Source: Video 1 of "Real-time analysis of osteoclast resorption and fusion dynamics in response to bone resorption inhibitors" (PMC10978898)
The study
The authors use live imaging of human osteoclasts (OCs), differentiated from blood CD14+ monocytes and seeded on bovine cortical bone slices, to study how they behave when the collagen-degrading enzyme cathepsin K (CatK) is inhibited.

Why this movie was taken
It compares OCs without inhibitor and with increasing doses of two CatK inhibitors: T06 (ectosteric, blocks only collagenase activity; 200 nM, 300 nM, 500 nM, 1 µM) and odanacatib, ODN (active site-directed; 15 and 50 nM). The file opens with a title card, and labels name the treatment and type of excavation. Green is F-actin (SiR-actin in live cells), marking OCs and their actin rings; red is rhodamine-labelled collagen at the bone surface; green over red can look yellow. Black marks where labelled collagen has been removed. Confocal imaging, 10x objective, a frame every 7 or about 21 min, recordings of 72 h. The order and exact timing of all clips are not known; no scale bar is stated.

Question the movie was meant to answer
How do the movement, actin organisation and bone excavations of OCs compare across inhibitors and doses?

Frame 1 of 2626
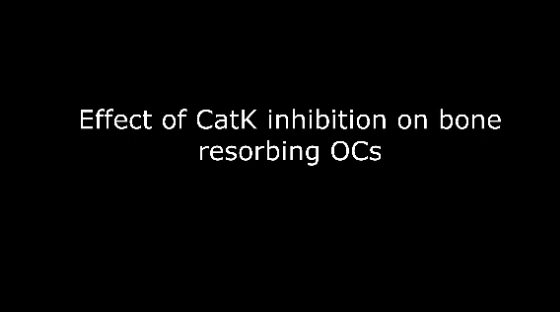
Osteoclasts are large multinucleated cells that form when monocyte-lineage precursors fuse; here they come from human CD14+ blood monocytes and sit on bovine cortical bone. From other work, a resorbing osteoclast packs podosomes into an F-actin ring that seals a patch of bone beneath it. Inside that seal, the ruffled border pumps out acid to dissolve mineral and secretes cathepsin K to cut the exposed collagen. The balance between the two steps shapes the excavation: when collagenolysis lags, exposed collagen builds up and the cell tends to stop and move on, leaving a round pit; when it keeps pace, the cell can resorb while travelling and carve a long trench.

The experiment loads the collagen step. T06 blocks only cathepsin K's collagenase activity, whereas odanacatib occupies its active site, so both should weaken collagen removal while leaving acid secretion largely intact. SiR-actin will report the cells and their rings, and loss of rhodamine-labelled surface collagen will report where they have eroded the matrix. I would expect trenches to give way to pits as dose rises.

No cell or bone is visible yet: this frame is only the title card, so it says nothing about the osteoclasts' starting state.

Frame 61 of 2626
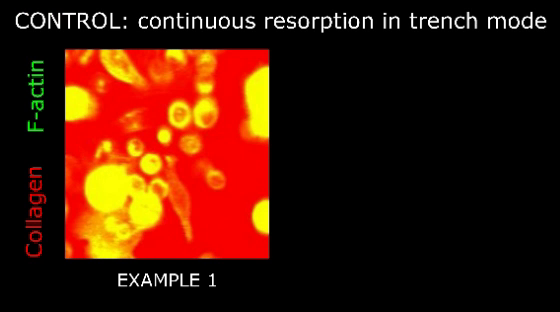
Without inhibitor, the osteoclast culture appears to be still settling on bone that has not yet been visibly eroded: rhodamine-collagen is continuous between and beneath the cells, with no dark patch where matrix has been cleared. The population is mixed. Large, rounded, strongly SiR-actin-positive bodies are probably multinucleated osteoclasts that have not flattened, though their signal is saturated, so internal actin cannot be read. Many small round cells are probably mononuclear precursors or small osteoclasts, and a few spindle-shaped cells have already spread and polarised.

Several of the small cells have an actin-rich rim around a dimmer centre. These may be early sealing rings, but cortical actin in a rounded cell seen in optical section would look the same. Loss of collagen inside a rim would favour a sealing zone, and none shows it yet. The label calls this continuous trench resorption, but a single time point cannot show travel or excavation, so this serves as the baseline.

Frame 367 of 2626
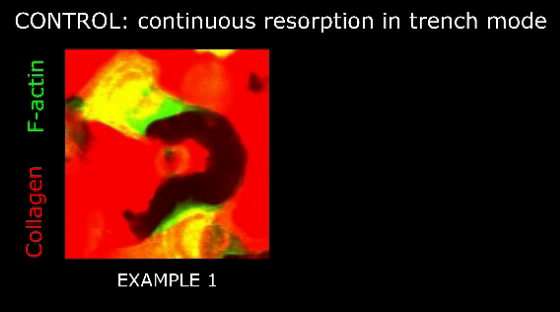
One osteoclast has entered trench mode: it keeps eroding bone while it travels, so collagen removal is evidently keeping pace with demineralisation. It was already spread, with a trailing tail, while rounded cells still drifted around it, and it gathered its F-actin into concentric bands before any collagen was lost beneath it. It then cleared a small patch and advanced in a curve, leaving a continuous collagen-free track of fairly constant width. The bands fill its body over intact collagen ahead, while its rear F-actin extends over cleared bone. This fits a sealing zone continually rebuilt forward, as described in other work (PMC5482982).

Not every untreated cell does this. A rounded cell and a large spread cell at the field's edges each uncovered a small pit as they moved off, and those pits hardly grew, so both had stopped.

A small round cell inside the curve stays put, and a dark spot appears and persists within its actin rim. It is probably a tiny sealed pit, although faint specks in the bone nearby make this less certain. A second large osteoclast has arrived beside the older trench; its F-actin overlaps the cleared edge, and collagen is lost beneath part of it, probably a new excavation.

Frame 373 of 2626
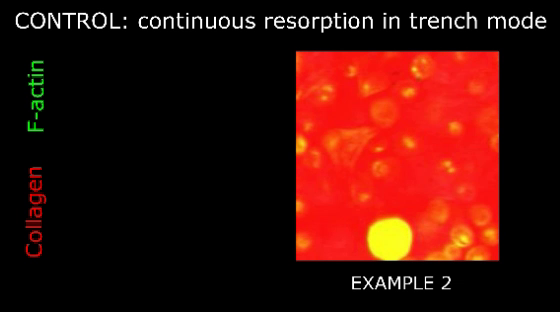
A second untreated osteoclast culture starts from much the same state as the first: cells are attached to bone, but none has visibly removed collagen. This is a different field, so the intact rhodamine-collagen is not repair of the earlier trench, and the cells barely change in the few frames seen so far.

The cells seem to be at different stages of attachment. One triangular cell has spread thinly, with faint F-actin along its edges and no closed ring, so it is probably anchored or migrating rather than sealed for resorption. Several small cells have compact actin spots, some inside a dim, broader outline, perhaps podosome clusters or thick cell centres within thin margins. The large rounded body, saturated for SiR-actin, could be an unspread multinucleated osteoclast, but a cell clump or dying cell would look similar. If it flattens and collagen then disappears at its actin ring, the first reading would be supported.

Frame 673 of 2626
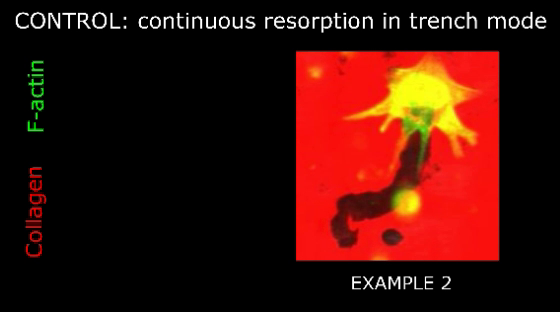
This osteoclast is resorbing and migrating as one coupled process, repeating the trench mode of the first untreated culture, but only after a brief false start. The large rounded body flattens where it sits into a spread, actin-rich cell, and as that cell shifts aside it uncovers a small round pit at the same place. So the body was indeed a resorbing osteoclast, and it is this one. The pit then barely grows, so erosion there has stopped.

The cell opens a second patch beside the pit, with collagen left between them, and from there advances fairly steadily, bending twice and leaving a continuous collagen-free track of similar width. Its dense, rounded F-actin zone stays at the leading end of the trench, probably as a sealing zone rebuilt forward as the wall is digested. Pointed protrusions grip intact collagen ahead and to the sides, while trailing actin strands extend over cleared bone and shorten or detach as the cell moves on.

Rounded actin-positive cells drift over the old trench without visibly enlarging it, so contact alone is not enough for excavation.

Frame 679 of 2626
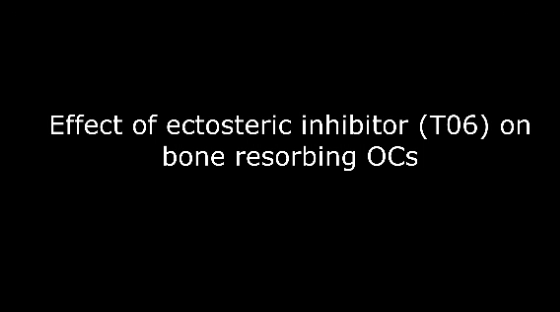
The second untreated osteoclast is still in trench mode when its recording ends: its dense F-actin zone still caps the leading end of the trench, so nothing suggests that resorption had stopped on its own. The rounded cell shifts further onto the old trench without visibly enlarging it, consistent with a loosely attached cell rather than a sealed, resorbing one.

The movie now turns to T06, and no treated cell is visible yet. Known work describes ectosteric inhibitors as binding cathepsin K away from its catalytic site, hindering the enzyme's action on collagen fibres while leaving its cleavage of other substrates largely intact. If collagenolysis is what sustains trenching, treated osteoclasts should still form actin rings and start excavations, but stall, leaving shorter trenches or separate pits. Failure to form rings at all would instead point to an effect on adhesion, actin or cell health.

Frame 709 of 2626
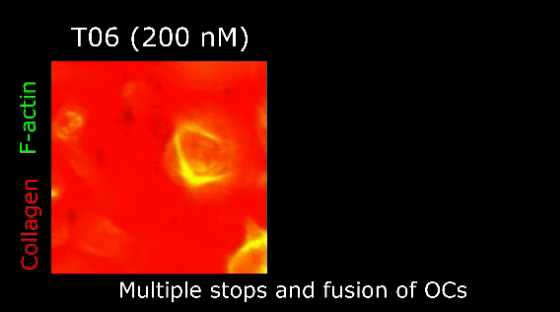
At 200 nM T06, osteoclasts still attach, spread and organise actin, which argues against the low dose causing a gross failure of adhesion or cytoskeleton. One large cell has a thick, angular F-actin band, strongest at one corner and weaker on the opposite side, with thin folds of actin inside and a faint margin outside it. Collagen labelling continues beneath and around it, so this is probably a peripheral podosome belt or tension-bearing cortical actin in a spread cell. It could also be a sealing zone being assembled, and clearing of collagen inside the band would support that.

A second actin-rich cell lies nearby, and several others are faint and flat. They are potential fusion partners, but no cells have visibly merged. The small dim spots in the collagen have no actin ring and may be bone texture or uneven labelling rather than pits. The label's stops and fusion cannot be judged yet, so this is the treated baseline.

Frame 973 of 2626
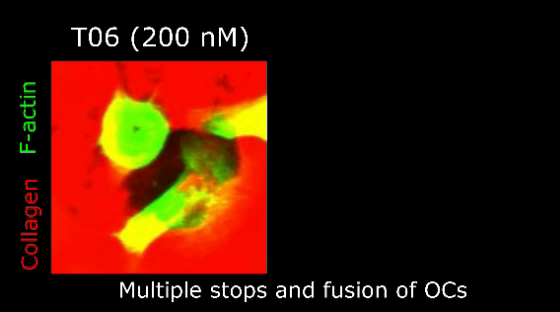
At 200 nM T06, osteoclasts still remove collagen, but this one works in episodes: it erodes a patch, shifts off it, spreads, returns to widen the same patch, and then starts again beside it. The first cleared patch overlaps the site of the earlier angular actin band, so that band was probably a sealing zone. The cell later flattens over intact collagen and becomes broad and round with a thin peripheral belt, while collagen thins irregularly beneath its centre. It then contracts, and dense F-actin gathers over this second excavation. The collagen left as an island between the two is cleared too, so the excavations join into one irregular hole. Weakened collagenolysis could cause such pauses, though untreated cells may also stop.

Its neighbour turns striped actin into a thick ring. Collagen then disappears beneath the ring's interior, strongly suggesting active sealing and resorption, and the footprint widens while the cell stays put.

By the end, the first cell has elongated along the exposed excavation, and another actin-rich cell reaches the first patch. The cells touch, but their borders remain distinct, so fusion is not yet shown.

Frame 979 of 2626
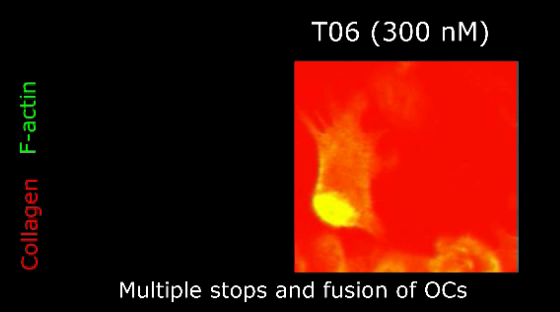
At 300 nM T06, in a new field, an osteoclast switches quickly from spreading to concentrating its actin, probably the start of a sealing zone. At first it is broad and thin, with a striated, curved F-actin band near one end. Within a few frames that band condenses into a compact, intensely SiR-actin-positive oval, while the rest of the cell narrows, its sides become concave and pointed extensions remain at its corners. This suggests podosomes clustering as actomyosin tension pulls in the margins between attachment points. Local rounding or thickening of the cell body could look similar; collagen loss beneath the oval would favour sealing.

Rhodamine-collagen is still continuous, so resorption has not visibly begun. Such rapid actin reorganisation argues that this dose leaves the cytoskeleton responsive, as expected if T06 acts on collagenolysis. A neighbour keeps a ring-like actin rim, and other cells lie close by, but none has fused. The 200 nM recording ended without a clear merger in the frames I saw.

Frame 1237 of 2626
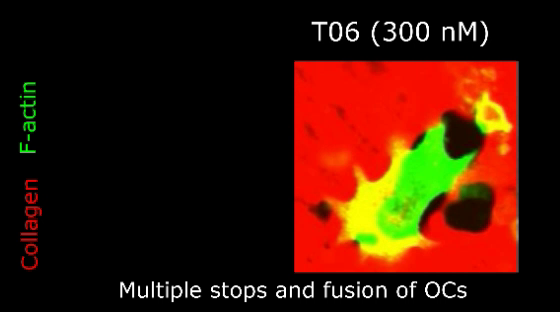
At 300 nM T06, the same osteoclast stops, relocates and restarts resorption several times. Its compact actin oval becomes a ring with collagen lost inside, confirming a sealing zone, and a small pit is uncovered as the cell leaves. It crosses the field, dropping two more small pits, then stops and clears a larger, two-lobed one some fifteen to twenty times their area. None enlarges much afterwards, so each marks resorption that ended.

The pit-maker then stretches off the large pit into a group of small actin-ringed neighbours and spreads among them. Within a few frames one much larger, actin-rich cell occupies that site and fewer separate neighbours are visible. This is probably fusion, although some neighbours remain beside it and overlap hides the membranes.

The large cell opens a new excavation under its centre and advances from it, thinning at the rear while a broad actin-rich front with pointed protrusions grips intact collagen. Collagen loss follows behind that front, so this dose has not abolished trench-like movement. It clears roughly one and a half times as much area per frame as it did over the two-lobed pit; pooled cathepsin K could explain this, though that is a guess.

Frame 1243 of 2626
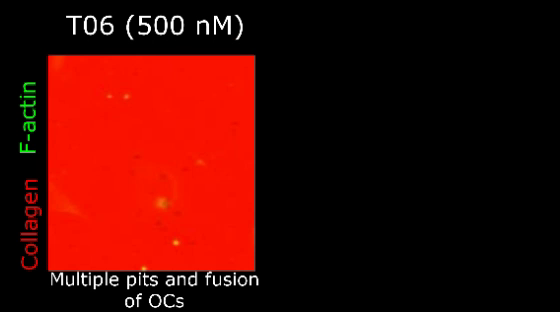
At 500 nM T06, a new field starts with intact collagen and no resorbing osteoclast. None of the cells has a dense F-actin band or closed ring. The clearest candidate is a small, blurred actin spot with a darker side, partly bordered by a very faint arc. This could be a thinly spread cell with actin gathered near one end and a weak peripheral belt, or a small rounded cell beside the edge of another. Faint, tapering actin at the field margin is probably part of a second cell reaching in, and the isolated bright points could be precursors, fragments or debris.

Weak actin here need not be a drug effect: a sparse field, early attachment or low SiR-actin uptake would look the same. The faint dark specks lack actin rings, so I read them as bone texture or uneven labelling. The labelled pits and fusion have yet to appear; a ring followed by collagen loss inside it would show that cells can still start resorption at this dose.

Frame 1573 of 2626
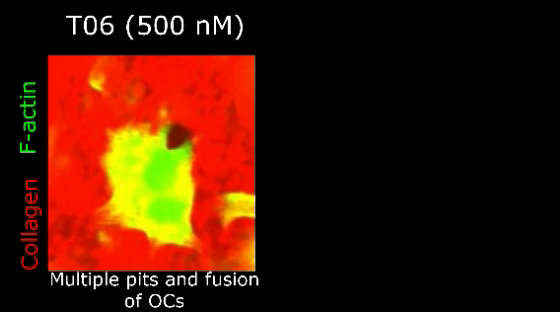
At 500 nM T06, an osteoclast still seals to bone and removes collagen, but in separate patches rather than along one continuous track. It arises where several cells meet. Two compact cells with ring-like F-actin and collagen inside touch, part and touch again, and another actin-rich cell joins them. They last appear pressed together with a visible boundary; soon one larger, spiky cell with no internal border occupies the site. Their independent movements show they were separate cells, so fusion is likely, although a rounded cell briefly at the field's edge could be one that left. The broad faint arc around them stays fixed as cells come and go, so it probably belongs to the bone. The field-wide collagen dimming reverses, so it is not erosion.

A round spot of pure F-actin signal, where collagen signal is missing, then appears under the cell and enlarges. The cell extends two arms away from it, fills out between them, and opens a second patch with collagen left between. Part of the excavated bone is now exposed at the cell's rear. This stop, short shift and restart would fit collagenolysis lagging behind demineralisation, though one cell cannot establish a dose effect.

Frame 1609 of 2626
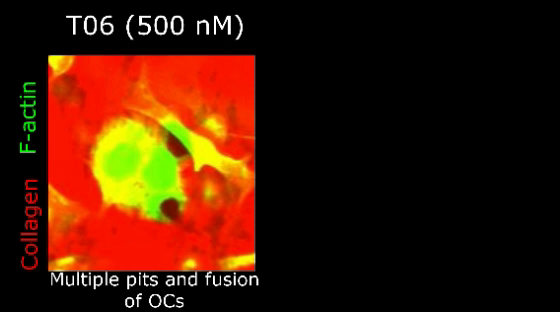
At 500 nM T06, the osteoclast shifts sideways and starts another pit instead of lengthening an existing one. It first pulls in its spiky margin and rounds up on the side facing away from the older excavations. Beneath that rounded lobe, patchy collagen loss gradually becomes a distinct round area of nearly pure F-actin signal, with collagen still present around it. This suggests a newly organised sealing zone, although saturated actin hides any ring.

As the cell withdraws, it uncovers the first excavation more fully and then the lower one. Much of this apparent growth is probably exposure rather than fresh erosion. Collagen left between the patches supports repeated stop, short move and restart, as expected if collagenolysis lags.

A small actin-positive body appears over the exposed first pit, and later a slender cell stretches across it. The slender cell's border remains distinct from the osteoclast's, so this is crossing or contact, not demonstrated fusion.

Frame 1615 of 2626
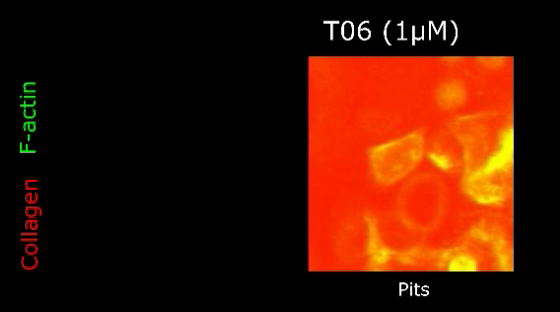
At 1 µM T06, the highest T06 dose in this set, osteoclasts in a new field still attach, spread and assemble ordered F-actin, so a gross failure of adhesion looks unlikely. Rhodamine-collagen is continuous, with no cleared pit yet, making this the treated baseline.

One angular cell has a continuous actin rim, brightest along a straight side that is probably under tension between anchored corners. Just below it, a smooth, faint oval F-actin ring encloses intact collagen. This may be the podosome belt of a thinly spread cell or a sealing zone before visible erosion; collagen loss confined to its interior would favour sealing. A small cell beside them concentrates actin on one side, and a larger neighbour has dense actin at one end, either of which could be ring assembly or local contraction.

The blurred round cell is probably unspread and above the bone surface. Neighbouring cells lie close, but none has visibly fused.

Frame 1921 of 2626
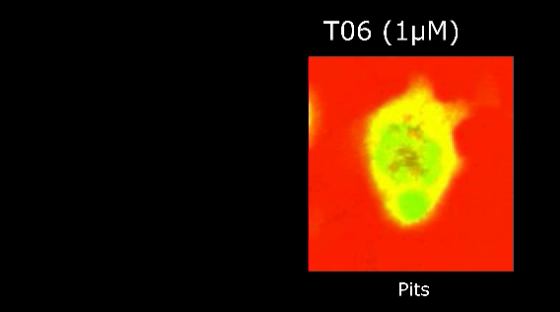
At 1 µM T06, an osteoclast still builds sealing rings and removes collagen, but it makes two neighbouring pits rather than travelling. The earlier faint oval stays in place and tightens into a compact actin ring, so it belonged to this cell. A small, round collagen-free patch then opens at the edge of a thicker ring, whose interior still holds collagen.

The small pit barely grows afterwards, while the adjacent ring thickens around a central actin mass and stays at the same site for most of the recording. Collagen inside dims first as an annulus around that mass, then becomes a broad, patchy loss, with labelled matrix left between the pits. This delay fits demineralisation outrunning partly blocked collagenolysis, though acid secretion is not visible. Finally the clear ring is lost and pointed protrusions extend on the side away from the first pit, perhaps preparing to relocate.

Spiky neighbours touch the cell midway and are gone later. Fusion could explain its growth, but so could spreading as they migrate away.

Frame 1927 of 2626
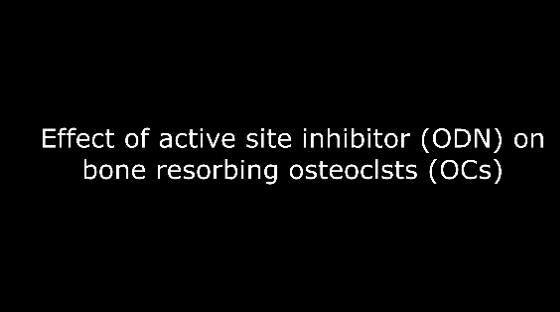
The 1 µM T06 osteoclast is last seen still covering its two neighbouring pits, with labelled collagen left between them and patchy residue inside the larger one. Whether its new protrusions lead to relocation is therefore unknown. Across the T06 clips, osteoclasts kept building actin-rich zones and removing collagen. The two highest doses showed separate pits rather than a long track, but these are single, selected cells.

The movie now turns to odanacatib, and no treated cell is visible yet. From other work, it binds cathepsin K's catalytic site reversibly, so it blocks cleavage of other substrates as well as collagen. If lost collagenolysis alone turns trenches into pits, odanacatib osteoclasts should also form rings, stall and restart. Additional changes in spreading, motility or fusion would point to those other substrates, or to off-target effects. Its nanomolar doses reflect its potency and need not match T06 in degree of inhibition.

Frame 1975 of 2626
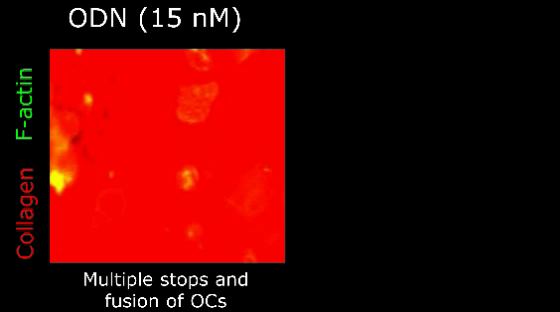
At 15 nM odanacatib, osteoclasts in a new field attach, spread and organise F-actin, so this dose has caused no gross failure of adhesion. Rhodamine-collagen is continuous under most cells, with no clear pit, making this the treated baseline; its signal is saturated, so slight thinning could be hidden.

One broad cell has mottled F-actin across its whole footprint and only a slightly stronger curved edge, suggesting scattered podosome clusters not yet gathered into a ring. A smaller cell has a dense, lobed actin core partly flanked by a crescent, which could be a sealing zone forming or simply a thick, contracted body. A very faint polygonal rim encloses intact collagen, probably the podosome belt of a thinly spread cell.

Beside the actin-rich mass at the field's edge, collagen is patchily darker. This could be early erosion, but bone texture is equally plausible without an enclosing ring. The labelled stops and fusion cannot yet be judged.

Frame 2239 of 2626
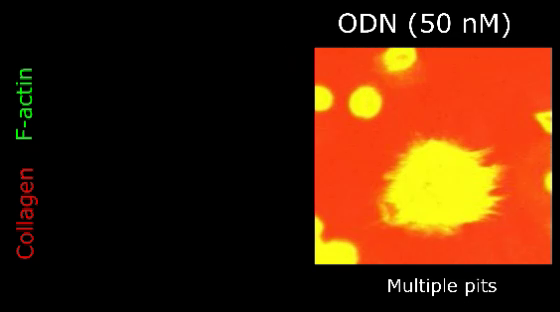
At 15 nM odanacatib, osteoclasts still seal and resorb, first in separate patches and then, after apparent fusions, over one broad, advancing excavation. Two touching cells, each with its own F-actin ring and its own patch of collagen loss, are replaced within a few frames by one large oval podosome belt enclosing both patches. This is strong evidence of fusion, though the membranes are not labelled. Its scattered collagen loss becomes a nearly complete annulus around residual collagen, suggesting erosion mainly near the inner edge of the seal.

Meanwhile another ringed cell makes several small, separate pits and comes alongside, with a cleared groove between them. Its ring then merges into the oval's actin-rich body, a second likely fusion. The larger cell advances away behind concentric F-actin bands and exposes cleared bone at its rear, while cleared area across the field roughly triples. Pooled cathepsin K might partly offset inhibition. The small pits left behind barely enlarge, marking stopped resorption.

At 50 nM, a new field starts with continuous collagen, rounded cells and one large spiky osteoclast. Its saturated actin hides any ring, but it can evidently attach and spread; no pit is visible.

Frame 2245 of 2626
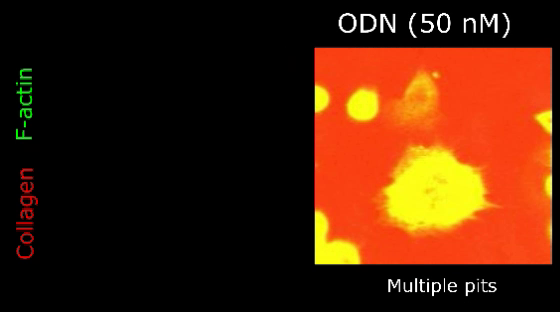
At 50 nM odanacatib, the large osteoclast pulls in its margin and becomes more compact, so its contractile cytoskeleton and adhesions remain dynamic. Most of the broad, ragged protrusions on one side shorten, leaving fine points that are probably retraction fibres still anchored to bone, while a thin, fainter actin fringe remains on the side nearest the neighbouring cells. A few small, irregular actin-poor spots become clearer near its centre. They could mark actin beginning to redistribute toward the periphery before ring assembly, but saturation hides any ring, and vacuoles or nuclei might also exclude actin. They do not turn toward pure F-actin signal, so they are not evidence of collagen loss.

The rounded cell at the field's edge is gone, and a dim, flattened cell with a paler centre now lies between its old site and the osteoclast. It may have spread and moved inward, though detachment and replacement would look similar. It remains separate from the osteoclast, and no pit is visible.

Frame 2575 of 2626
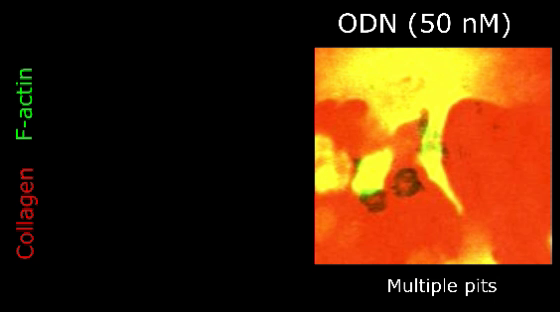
At 50 nM odanacatib, the osteoclast remains highly mobile but resorbs in small, separate pits, as expected if collagenolysis lags far behind demineralisation. It first makes contact with the dim flattened cell, and within a few frames one continuous, thinly spread outline covers both sites, probably a fusion. A clear actin ring forms in it over intact collagen, so this dose still permits ring assembly. The cell compacts, then shifts and narrows at a waist where two small collagen-free patches emerge. It spreads back over that area, and patches of nearly pure F-actin signal mark collagen loss beneath it, with another near its opposite margin.

Finally it spreads into a broad sheet and moves off, trailing a tapered, still-anchored tail across one eroded patch. The two pits left exposed are ring-like, with collagen remaining in their centres, suggesting erosion near the inner edge of a small seal, as at 15 nM. Intact collagen separates them, so travel was not coupled to continuous excavation.

Other small cells touch it, and one briefly shares continuous actin. A separate actin-rich cell later lies over one pit, so temporary contact or splitting off of a lobe is as plausible as further fusion.

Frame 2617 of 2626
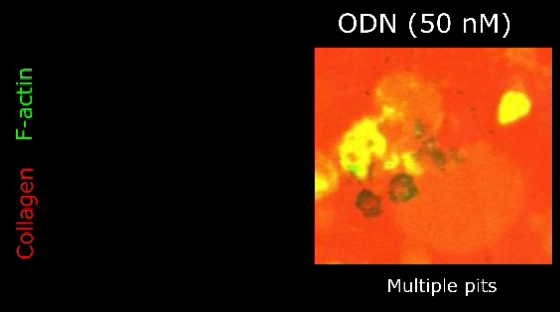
The 50 nM odanacatib osteoclast probably dies here, ending its resorption with separate pits rather than a trench. Its anchored tail first thins and retracts. The cell then spreads back toward the pits, so its earlier move away was only temporary, and contracts into dense lobes. Soon afterwards its coherent body is gone, leaving broken F-actin clumps beside two large, smooth, faint discs that dim over the remaining frames. These look like membrane ballooning after the actin cortex detaches or ruptures, with cytoplasm leaking out, though very thin cells could look similar. One death cannot be blamed on odanacatib; natural lifespan or imaging stress would also fit.

A compact actin-rich cell persists beside the remains and becomes lobed with actin-poor holes. It could be a surviving neighbour or a fragment.

The ring-like pits keep their size and collagen centres while slender cells cross them. The irregular cluster nearby is now exposed, confirming several small excavations separated by intact collagen.

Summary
Osteoclasts seal bone with F-actin, then, from other work, dissolve mineral with acid and digest the exposed collagen with cathepsin K. Times are movie frames, because the clips differ in interval. Without inhibitor (frames 61-679), two osteoclasts travelled as they eroded, leaving continuous trenches behind a dense F-actin front; one first abandoned a small pit. At 200 nM T06 (709-973), resorption was episodic, in patches that joined. At 300 nM (979-1237), one cell left three small pits and a larger one, moved into a group of neighbours, and a larger cell then advanced over a new excavation. At 500 nM (1243-1609), several cells gave way to one that opened separate pits; at 1 µM (1615-1921), one cell made two neighbouring pits. At 15 nM odanacatib (1975-2239), two ringed cells became one, a third merged with it, and patchy erosion became a broad, advancing excavation. At 50 nM (2239-2617), a mobile osteoclast left small, separate pits, then probably died. Actin-rich zones and collagen loss occurred at every dose.

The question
Partly. Untreated osteoclasts coupled movement to resorption, making trenches (367, 673). Cells at the higher doses of both inhibitors left separate pits (1573-1609 and 1921 for T06; 2575-2617 for odanacatib). Lower doses were mixed: stops and small pits, then some advancing excavation (1237, 2239). F-actin rings or dense actin zones persisted throughout, so neither drug visibly prevented actin organisation, though saturation often hid detail. This supports stalled collagenolysis, with no clear difference between the drugs, in line with other work in which both prevented the shift from pit to trench (PMC12266958). Fusion is likely in several treated clips: clearest at 15 nM odanacatib (two rings replaced by one oval at about 2011-2016, another merger by about 2111), probable at 300 nM T06 (1091-1106), 500 nM T06 (by 1366) and 50 nM odanacatib (2246-2256). Membranes and nuclei are unlabelled, so none is proven. The clips are single, selected fields without a scale bar, so pit frequencies, fusion rates and dose-response cannot be measured.

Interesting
First, collagen was often lost as an annulus, leaving the centre labelled: at 15 nM odanacatib this was temporary (about 2050-2066), at 50 nM it persisted (2575-2617), and a fainter version formed at 1 µM T06 (about 1836-1881), so it is not peculiar to one drug. Erosion may be concentrated near the inner edge of the seal, or central collagen may be demineralised but undigested. The pattern is fairly clear, the cause uncertain. Depth profiling, mineral staining and cathepsin K localisation would separate these.

Second, advancing excavation despite inhibitor followed apparent fusion in both clips that showed it (1237, 2239). At 300 nM T06 the enlarged cell cleared roughly one and a half times as much area per frame as before. Fusion might pool enough cathepsin K to offset partial inhibition, but large cells may simply resorb more, and the merged cell at 500 nM T06 still made separate pits. Confidence is low to moderate. Mixing two membrane-labelled populations, counting nuclei and blocking fusion would test whether merging restores trenching at a fixed dose.

Third, the 50 nM odanacatib osteoclast broke into F-actin clumps beside large, faint discs (2601-2617), resembling membrane ballooning during death. Other cells in the field also broke up in the last frames (2621-2626), which suggests ageing or imaging stress at least as much as the drug. I am moderately confident that it died, but not of the cause. Live caspase and membrane-permeability dyes, with untreated and unimaged controls, would identify the type of death and any drug dependence.

